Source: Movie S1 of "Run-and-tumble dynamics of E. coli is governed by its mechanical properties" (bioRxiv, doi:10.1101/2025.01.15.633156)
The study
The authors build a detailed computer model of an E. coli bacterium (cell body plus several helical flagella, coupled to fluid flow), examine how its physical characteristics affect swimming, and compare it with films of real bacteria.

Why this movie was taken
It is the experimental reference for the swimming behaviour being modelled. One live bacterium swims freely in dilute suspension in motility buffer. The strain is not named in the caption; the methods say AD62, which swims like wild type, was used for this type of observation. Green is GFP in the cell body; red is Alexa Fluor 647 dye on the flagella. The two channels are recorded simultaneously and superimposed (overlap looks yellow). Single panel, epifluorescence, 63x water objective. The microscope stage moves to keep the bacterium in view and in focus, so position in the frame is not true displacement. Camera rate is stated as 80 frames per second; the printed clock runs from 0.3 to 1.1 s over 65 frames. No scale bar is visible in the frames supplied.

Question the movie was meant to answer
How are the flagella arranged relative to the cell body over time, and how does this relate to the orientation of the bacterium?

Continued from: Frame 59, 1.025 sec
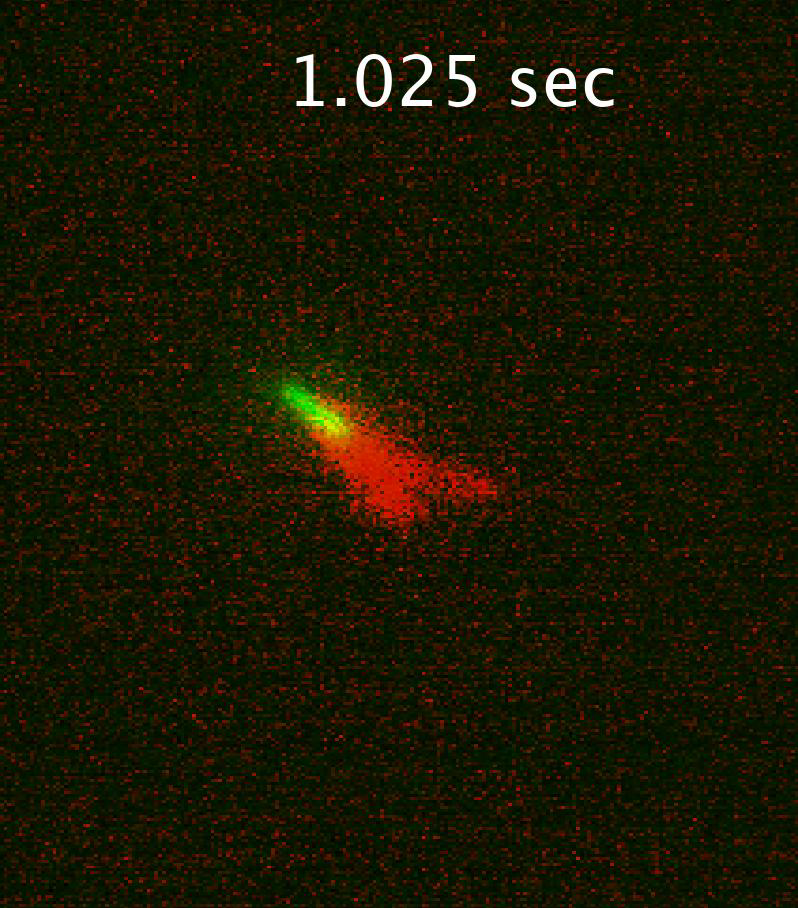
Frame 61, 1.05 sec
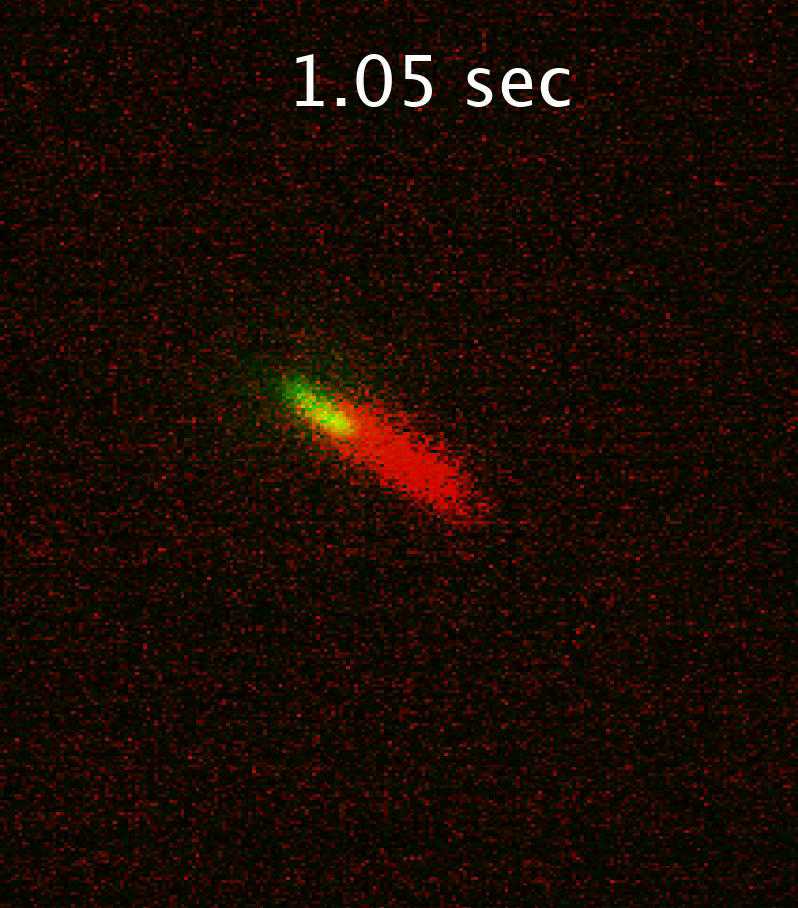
The cell gathers its filaments back into one tail, this time without turning its body much. By 1.0375 s the broad group and the thinner strand have merged into a single tail, with only its tip still bent along the strand's former direction. By 1.05 s the tail is straight and tapered, within a few degrees of the body's axis. The joining takes two frames at most, and the body's heading changes by only about 5°.

This supports the reading that the outlying filaments were already being drawn in, probably by mostly counterclockwise rotation and the flow between them. With the filaments pulling along one line close to the body axis, little sideways torque is left to turn the body, so a run may be resuming with the bare pole leading. The bundle is still broad near the body, however, and the earlier gathered tails soon loosened, so stability is not yet shown. Motor direction remains unresolved.

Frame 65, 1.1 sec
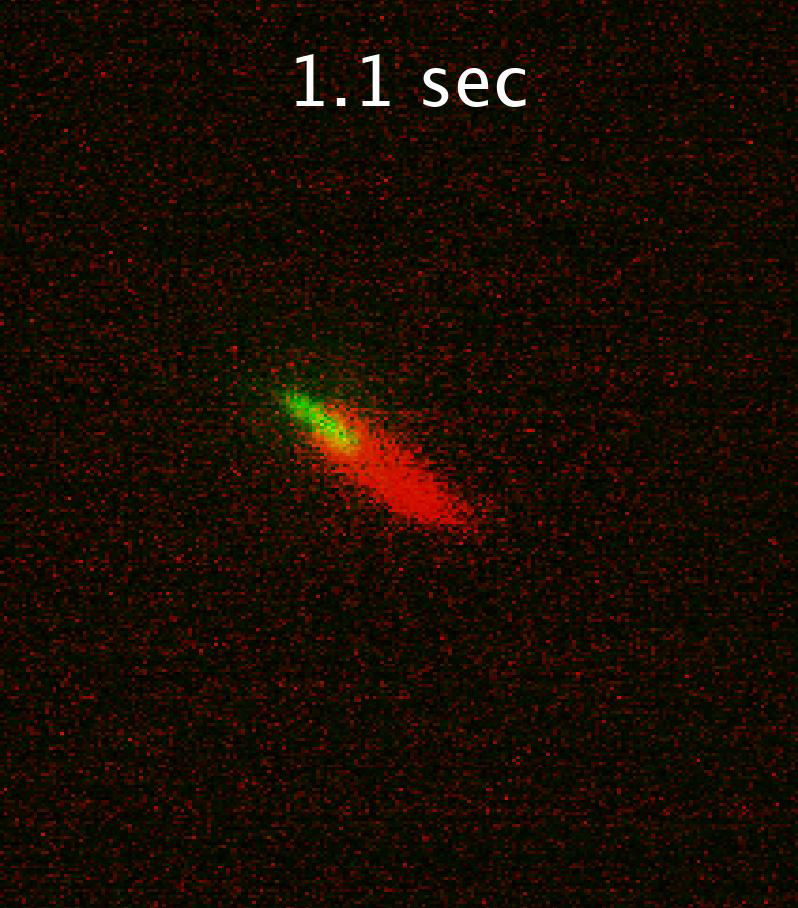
The cell holds its filaments in one bundle and is probably swimming steadily again, with the bare pole leading. The tail stays single and tapered from 1.05 to 1.1 s, turning by only about 5°, and no filament splays away. This outlasts the earlier gathered tails, so it strengthens the case for a resumed run, though 0.05 s is still short.

The body swings about 10° relative to its 1.05 s angle at 1.0625 s, then returns by 1.075 s while the tail barely follows. That resembles the pre-tumble wobble but is smaller, probably because the bundle now pulls closer to the body axis; a swing partly toward or away from the viewer could also look reduced. One brief swing, seen in a single frame, is too little to time the body's rotation.

Filament signal still spreads around the body's tail-side half, so the bundle's base may remain loose. Mostly counterclockwise rotation would explain its persistence, but motor direction remains unresolved.

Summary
The cell swims by turning helical filaments with rotary motors. Gathered into one bundle, they push the body, which counter-rotates to balance their torque. From 0.3 to 0.5 s the cell appeared to run: the bundle stayed compact while the body swung about it, by up to roughly 20–25° at a time, at perhaps 25–30 turns per second (few cycles, aliasing possible). Near 0.525 s the bundle loosened, and by 0.5625 s filaments pulled from opposite halves of the body as it turned by over 120°. One or more motors had probably switched to clockwise, though rotation direction was never resolved.

Filaments regathered by 0.675 s, came apart by 0.7125 s, and formed a loose tail from 0.775 s, while the body tipped toward the line of sight near 0.7625 s. From 0.8 to 0.8375 s the body apparently turned about 150° one way, through crosswise, into line with its tail. A loose group then swung around the body, lying beside its leading half near 0.925 and again from 0.975 s. From 1.05 to 1.1 s one tail persisted near the body axis, probably a resumed run, with its direction about 90° from that at 0.3 s in the image.

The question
The movie answers partly. It clearly shows two arrangements: filaments gathered into one tail, nearly parallel to the body (0.3–0.5 and 1.05–1.1 s), and filaments spread into groups around the body (0.5625, 0.5875, 0.7125, 0.9875 s). While gathered, the body mostly wobbles and returns within a few frames; its largest turns, each over 100°, come while filaments are spread or loosely joined. Loose filaments do not always turn the body: it kept its heading to within a wobble from 0.8375 to 0.95 s.

The movie cannot settle cause. Loosening and turning sometimes overlap within a few frames, and at 0.975 s turning preceded the widest spread. Motor direction, individual filaments and depth are unresolved, and this is one cell.

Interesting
1. The cell gathered its filaments at 0.675 and 0.9625 s, then lost a single tail within about 0.04 s. The first tail was still broad, and before the second a group had already lain beside the leading half. Bundling may fail until the filament bases close up, until enough motors turn counterclockwise, or because new reversals intervene. The loss is clear; the cause is a guess. High-speed imaging of filament rotation, or a smooth-swimming CheY deletion mutant with bundles disrupted mechanically, could separate these.

2. The body may have swapped ends relative to its tail twice, by 0.7125 s and again by 0.8375 s, so the pole that led at first would lead again at the end. Confidence is low: the body turned 50–65° between some frames, and if it carried on through the line of sight near 0.7625 s there was a further swap. Marking one pole and filming faster in three dimensions would test it.

3. The wobble fell from about 20–25° before the tumble to about 10° afterward. Each rebundling may set a new bundle-to-body angle, and so a new wobble. Confidence is low: one late swing, and out-of-plane tilt could hide more. Tracking many cells through successive runs in three dimensions would show whether the angle resets after each tumble.

